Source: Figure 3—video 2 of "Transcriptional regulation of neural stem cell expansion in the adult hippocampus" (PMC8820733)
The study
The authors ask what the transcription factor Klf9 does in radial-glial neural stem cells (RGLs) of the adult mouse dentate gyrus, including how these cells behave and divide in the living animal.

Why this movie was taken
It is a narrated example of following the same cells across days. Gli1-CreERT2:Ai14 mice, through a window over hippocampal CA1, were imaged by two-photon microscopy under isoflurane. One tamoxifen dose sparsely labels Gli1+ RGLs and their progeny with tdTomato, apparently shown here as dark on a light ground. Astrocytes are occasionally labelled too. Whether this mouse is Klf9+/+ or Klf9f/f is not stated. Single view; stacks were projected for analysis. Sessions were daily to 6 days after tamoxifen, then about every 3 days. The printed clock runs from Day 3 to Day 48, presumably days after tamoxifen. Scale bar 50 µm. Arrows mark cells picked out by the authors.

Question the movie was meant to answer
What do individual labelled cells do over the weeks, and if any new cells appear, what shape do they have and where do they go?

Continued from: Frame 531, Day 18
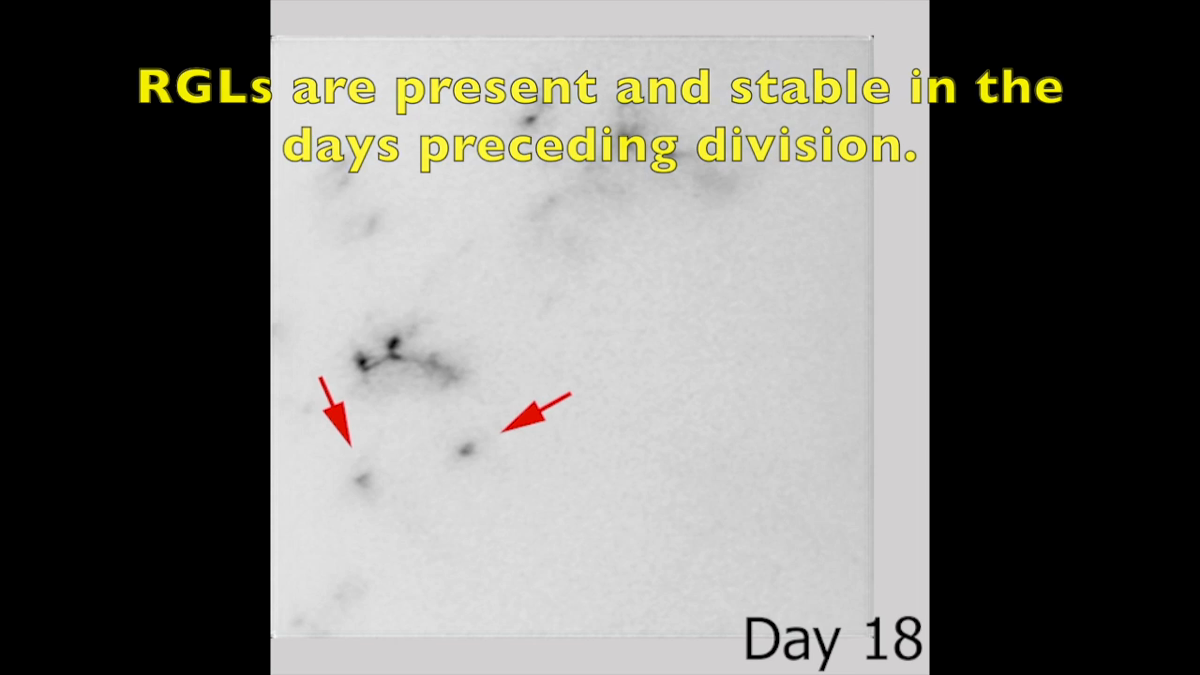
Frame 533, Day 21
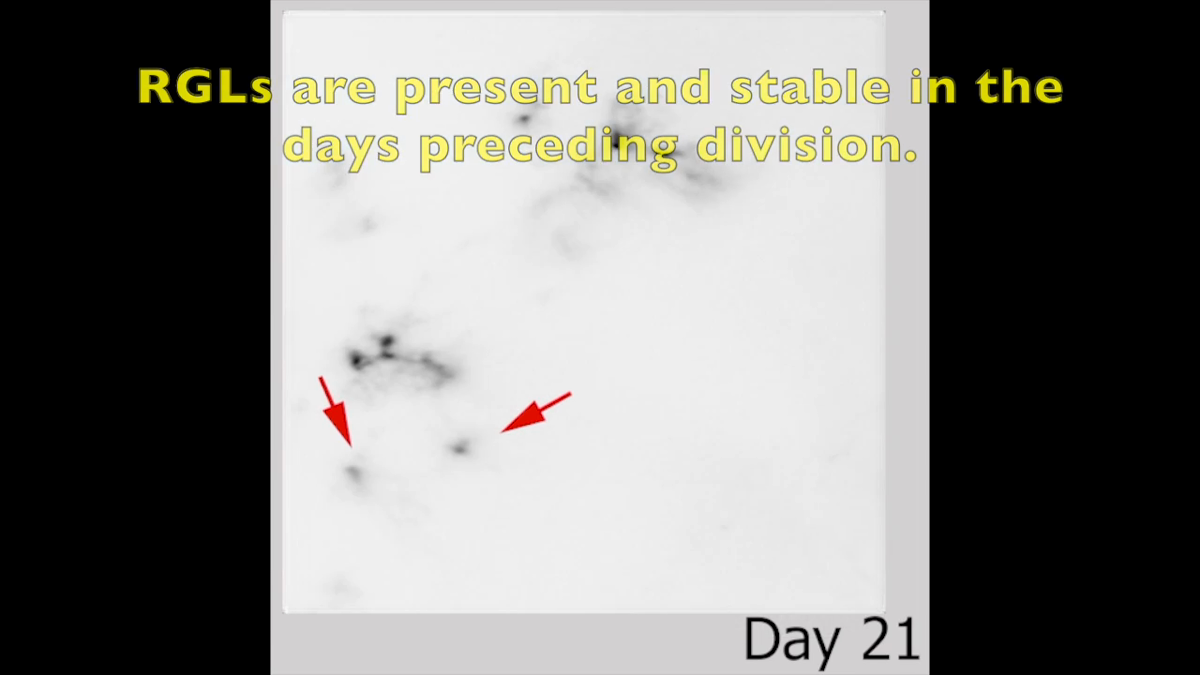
The two marked radial glia are still single and anchored at Day 21, so neither has left a separate labelled daughter over these three days. The lower right-hand cell remains a compact soma. The lower cell sits a few micrometres nearer the trio than the common shift predicts, and its signal now trails away from the trio. A soma changing shape before mitosis could do this, but a tilted radial process or uneven brain motion is at least as likely.

The trio shows finer structure against a cleaner background. Its upper cell's smaller lobe is a distinct dark knot on the process joining its neighbours, and another small swelling lies farther along toward the right-hand tuft. Such knots fit branch points, though a small soma on the process is not excluded. The upper-right patches also resolve into fans of fine branches, suggesting bushy astrocytes or radial-glial arbors, probably better imaged rather than newly grown. The cell below the trio remains missing.

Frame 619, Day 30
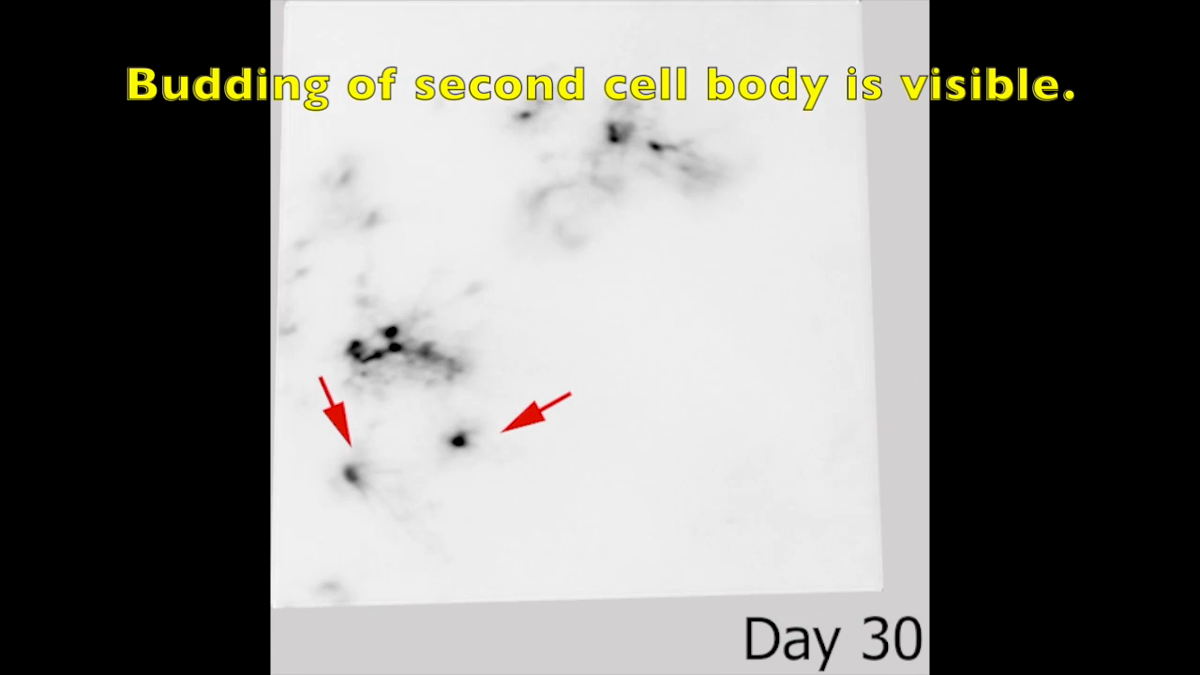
The authors now report a second cell body budding, so at least one marked radial glial cell has probably begun or completed a division. Their caption already appears over the Day 21 image, so it does not date the event. I cannot resolve two separate somata at either arrow through Day 30. The lower cell is the better candidate: nearly round at Day 24, about 10 by 9 µm, it is drawn out to about 11 by 8 µm away from the trio at Days 27 and 30. It trailed that way at Day 21, though, and fine processes fan out on the same side, so a process remains possible. The lower right-hand cell is stronger but still one compact body, with only a faint fringe on the side away from the lower cell that it has carried since before the caption.

"Budding" would not be literal here. Mitosis usually takes about an hour, so a bulge lasting days would be a daughter soma lying against its mother after cytokinesis.

The unmarked trio also changes: by Day 30 its left-hand cell looks two-lobed and the knot below its upper cell is rounder. A thin process rising from it at Day 27 is beaded at Day 30. These could be new somata or varicosities, but signal strengthens throughout the labelled cells, so better imaging may simply reveal them.

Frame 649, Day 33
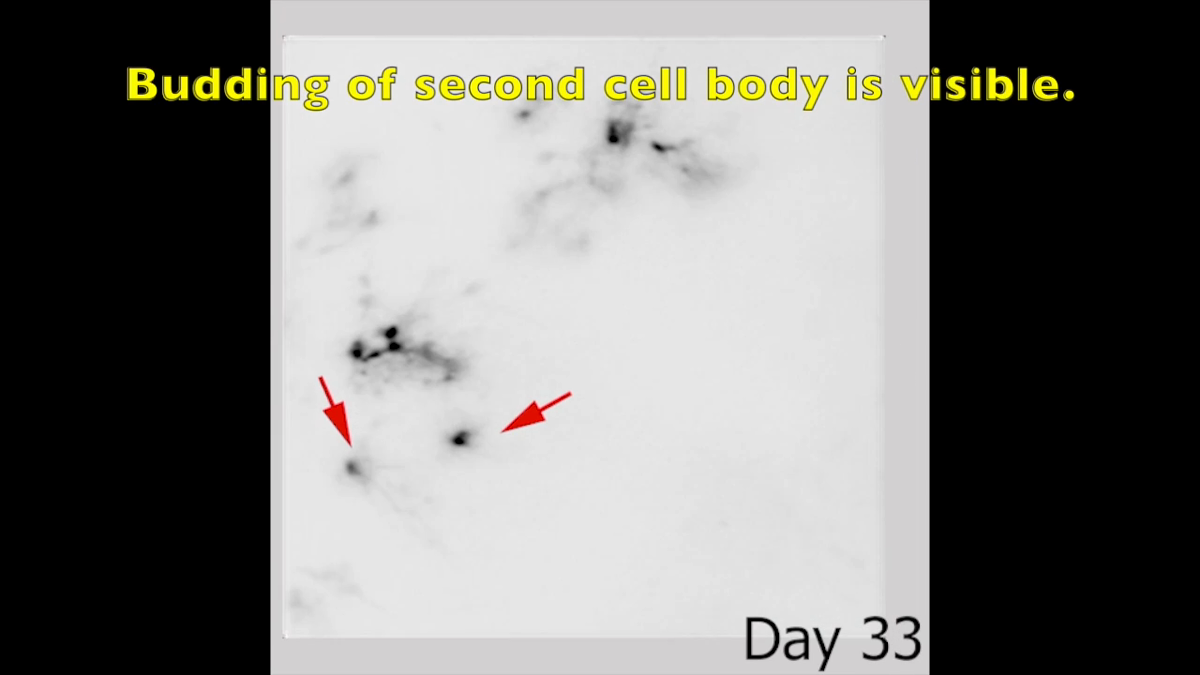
The lower right-hand radial glial cell now gives the better hint of the second cell body the authors report, so my preference at Day 30 for the lower cell looks wrong. Until then it was one compact body with a faint fringe; its soma now carries a short lobe on that same side, away from the lower cell, set off by a slight notch. This could be a daughter soma still lying against its mother, perhaps a few days or less after mitosis. The base of a process would look similar, and the old fringe shows that a process was probably there. Separation into two bodies in later sessions would favour division.

The lower cell has become smaller and paler, without leaving a separate soma where it was drawn out. Its fan of fine branches persists, so the Day 30 extension was more likely a process, or a tilted view of the soma.

The trio's upper soma and the knot below it hold their places, so they are lasting structures, whether somata or branch points. Its left-hand cell looks less two-lobed, which weakens the case for division there.

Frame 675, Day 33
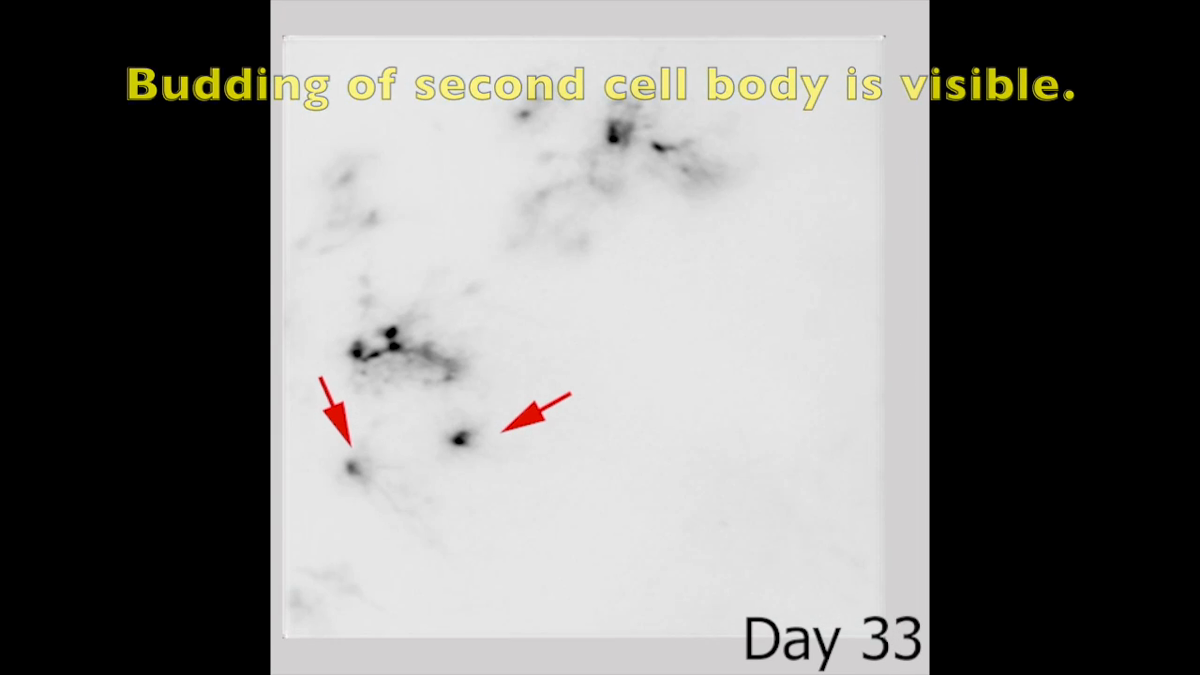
No biological time passes here: the same Day 33 session stays on screen, and the two marked radial glia and the trio are unchanged. The short lobe on the lower right-hand cell is therefore still one observation, and division rests mainly on the authors' reading of the full stacks.

If that lobe is a daughter, its later behaviour should show what kind of division this was. In other work, a symmetric division leaves two neighbouring somata, each with a radial process, whereas intermediate progenitors have short multipolar processes and their neuroblast progeny migrate along the subgranular zone [PMC5840617]. An astrocyte daughter would become bushy. Radial processes that rise toward the objective are foreshortened here. The lower cell's fan instead spreads sideways for up to about 75 µm, but which branches belong to which soma is unclear. Two similar, stationary somata alone would therefore not prove self-renewal. A daughter that moves away from its mother would be easier to interpret, and would also rule out the base of a process.

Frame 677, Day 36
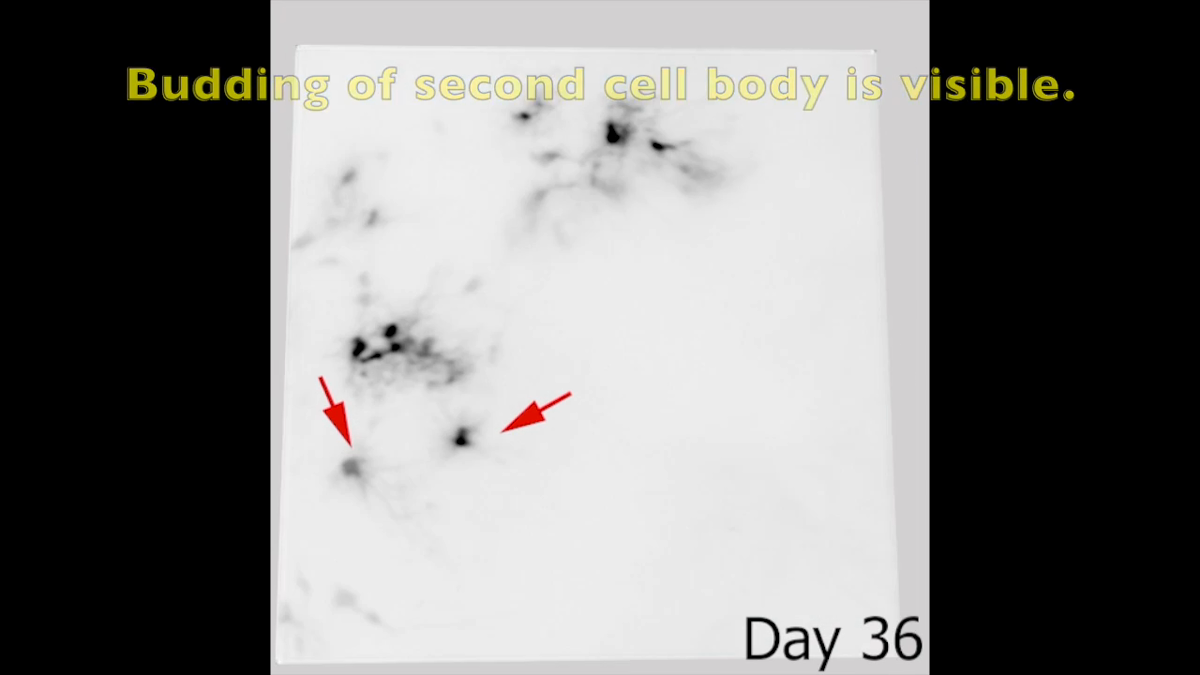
The lower right-hand radial glial cell becomes clearly larger on one side, as expected if the Day 33 lobe is a daughter soma lying against it. The lobe, on the side toward the trio and away from the lower cell, now reaches about 7 µm from the main body's centre at half strength, against about 4 to 5 µm in every session from Day 15 to Day 33. It is nearly as wide as the main body instead of tapering like a process. This strengthens the daughter reading, although the two parts are not separated and a thickened process base could still contribute. Both stay in place.

The lower cell's soma is broader again, with fine processes spreading around it. Its Day 33 shrinkage was therefore probably depth or focus. Two overlapping somata could also broaden it, but I see no boundary.

Far below this pair, the bottom-most cell shows an oval soma with one process of about 37 µm that swells along its length, a shape closer to a young neuron than to a bushy astrocyte. The trio's right-hand tuft resolves into a dense arbor, strengthening the astrocyte possibility there, and its left-hand cell looks two-lobed again. This session's realignment visibly skews the field, so altered tilt could explain some of these shape changes.

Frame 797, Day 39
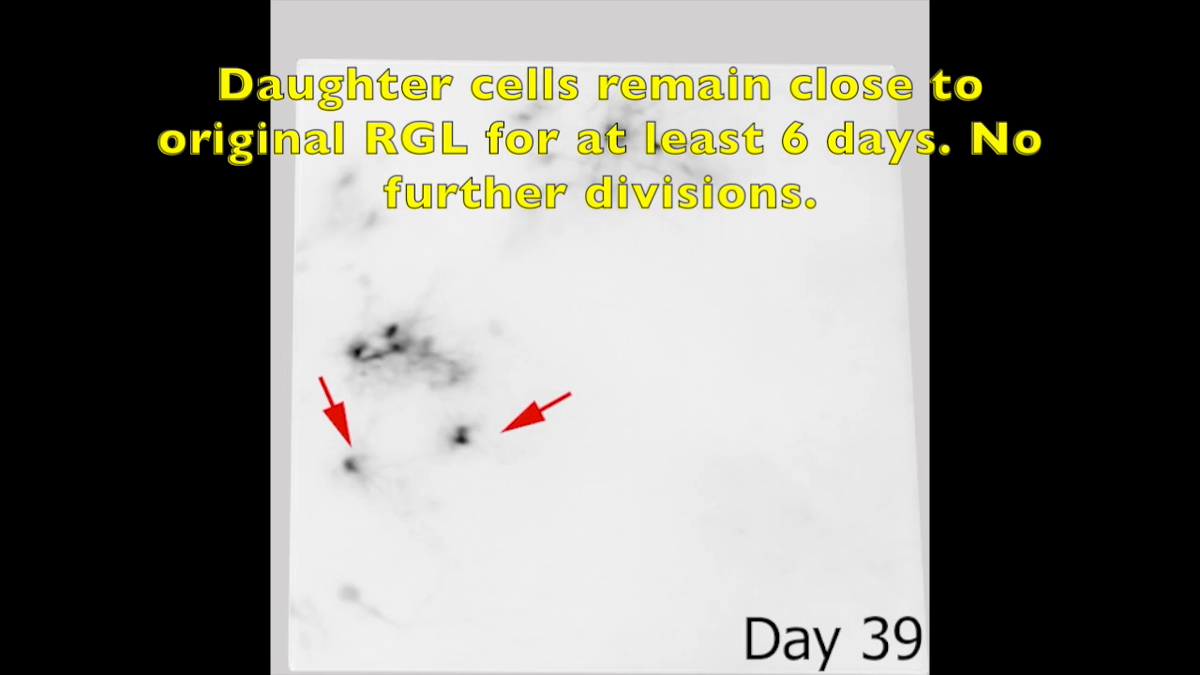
The authors now report that the marked radial glia have divided, and that the daughters have stayed beside them for at least six days without dividing again. Both marked cells hold their places at Day 39, with no labelled soma migrating away. The lower right-hand cell keeps the enlarged, two-lobed outline of Day 36, with the lobe still reaching more than 6 µm from the main body's centre. That continuity favours a touching daughter, although a lasting process base could give this outline. The lower cell is smaller and darker while most of the field has faded; a change in sampled depth is likelier than a biological change, and I see no second soma there.

In other work, neuronal progenitors often divide again or die within days. A lingering, undividing daughter therefore fits a stem cell or an astrocyte better, though a quiet or slowly maturing neuronal cell is possible. Three-day gaps could also hide a division followed by death.

The trio stays put, and its left-hand cell looks less two-lobed again, weakening division there.

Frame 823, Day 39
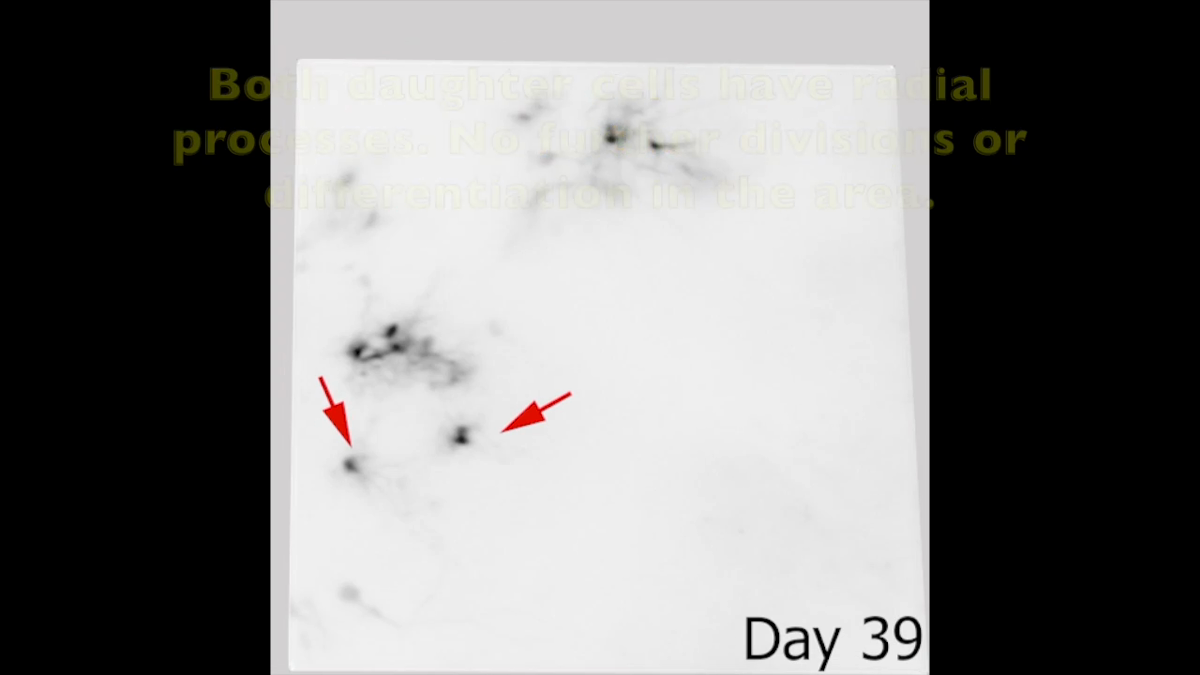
No biological time passes here: the same Day 39 session stays on screen, and the marked radial glia and the trio are unchanged. What is new is the authors' reading that both daughter cells have radial processes, with no further division or differentiation in the area. Of the fates I left open, that favours symmetric self-renewal, in which one stem cell becomes two, over a neuronal progenitor or an astrocyte.

In other work, a dividing radial glial cell can keep its process through mitosis, so a stem-like daughter would then have to grow its own over the following days. I cannot check that here: a process rising toward the objective collapses onto its soma in projection, the lower right-hand cell shows only a two-lobed outline, and the lower cell's fine fan could belong to one cell. Six quiet days suggest, but do not prove, a return to quiescence. With genotype unstated, this says nothing yet about Klf9.

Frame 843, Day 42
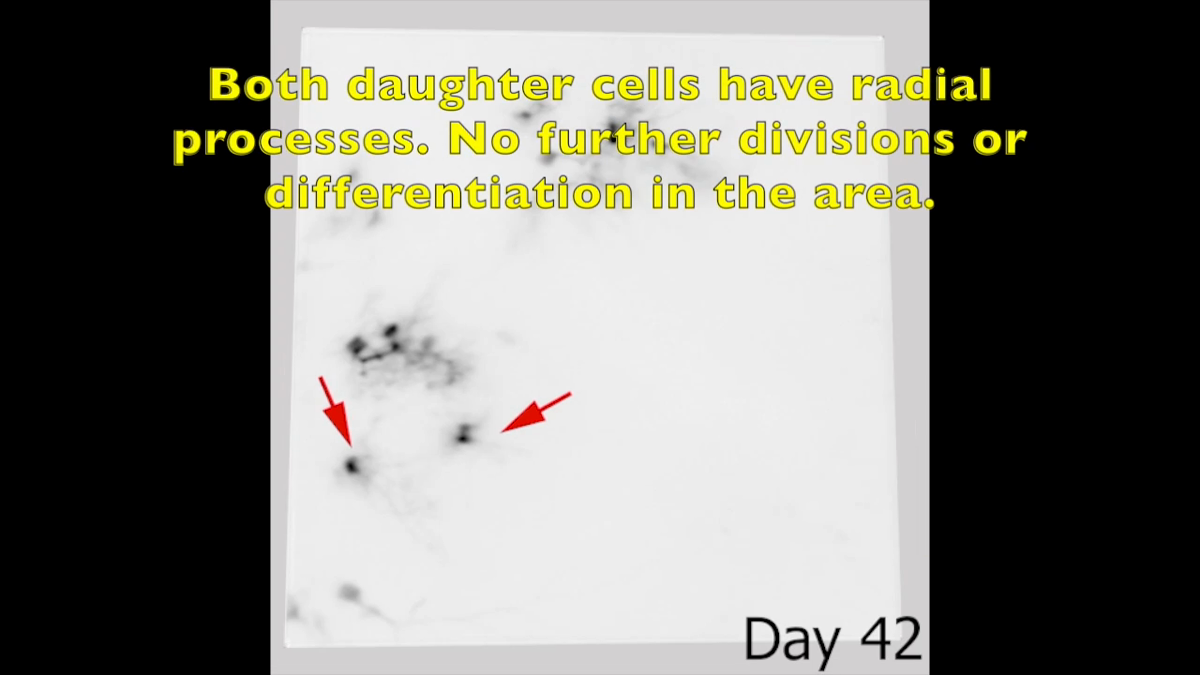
The marked radial glia and any daughters beside them remain settled at Day 42. Both marked cells hold their places, and no new labelled soma appears around them or moves away. If the lower right-hand cell's Day 33 lobe was a daughter, it has now lingered for about nine days. In other work, neuronal progeny would often have multiplied, died or begun growing dendrites by then, so this weakly supports the authors' self-renewal reading.

The lower right-hand cell now shows, for the first time, two separate signal peaks about 6 µm apart with a shallow dip between them. Two touching or overlapping somata explain this better than a process base that tapers, though a swelling on a process is not excluded. The lower cell is broader and darker again with its fan of fine processes intact, so its pale neighbourhood at Day 39 was probably depth or focus; no second soma is resolved there.

The bottom-most cell keeps its oval soma and bent process, about 37 µm long as at Day 36, and finer branches now continue beyond the bend. That supports a neuronal cell, but its founder is unknown. The trio's left-hand cell is broader, and the beaded process below it stands out more separately. Clearer sampling could explain both, so I would not call this a division.

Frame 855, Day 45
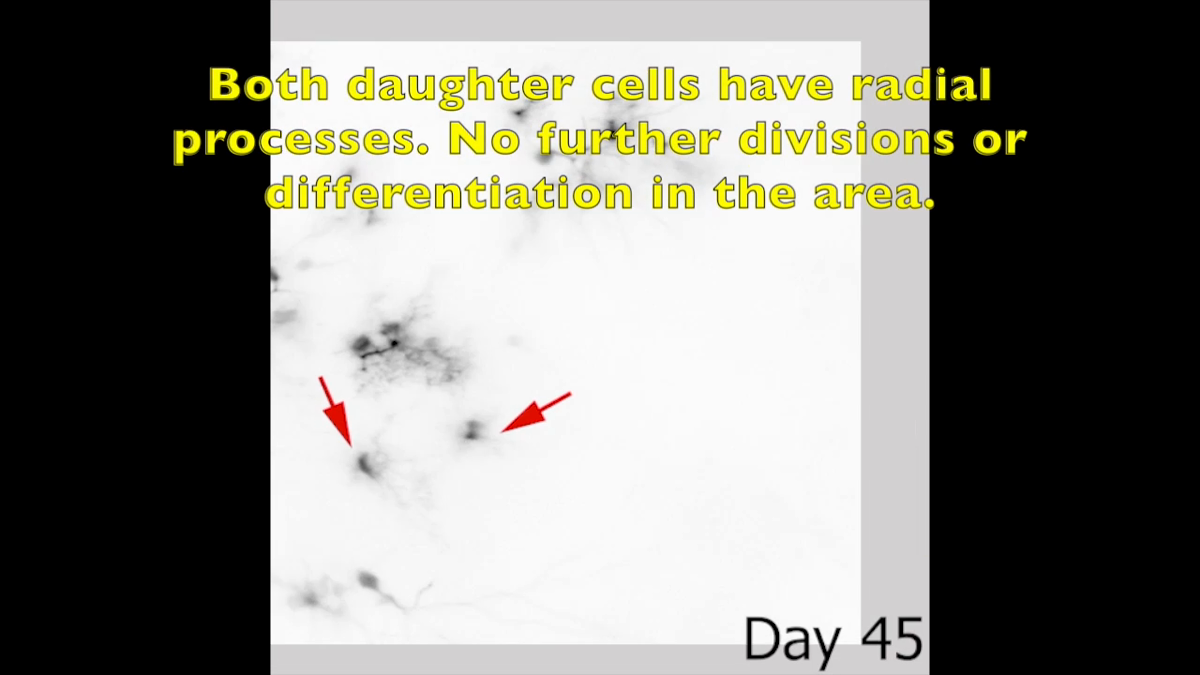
The marked radial glia and any daughters stay settled at Day 45, with no new labelled soma beside them and none migrating into the empty tissue beyond. The lower right-hand cell again shows two peaks about 6 µm apart, and the second is relatively stronger than at Day 42, about 0.7 of the first. That fits a daughter remaining against its mother, without quite excluding a lasting process base. The lower cell's soma now looks curved, with several fine processes spreading from one side. It cradles a faint ring about 9 µm across with a pale centre. A dim second soma could look like this, but so could processes wrapped around an unlabelled cell or a small vessel.

The bottom-most cell, far from the marked pair, stands out more. Its oval soma gives off one thick process that runs sideways and bends, the same process seen since Day 36, and its continuing branches are now sharper. This shape suggests a neuronal cell more than a bushy astrocyte; the sharpening itself is probably clearer sampling, and its founder is unknown. The trio's dense arbor persists, still favouring an astrocyte there.

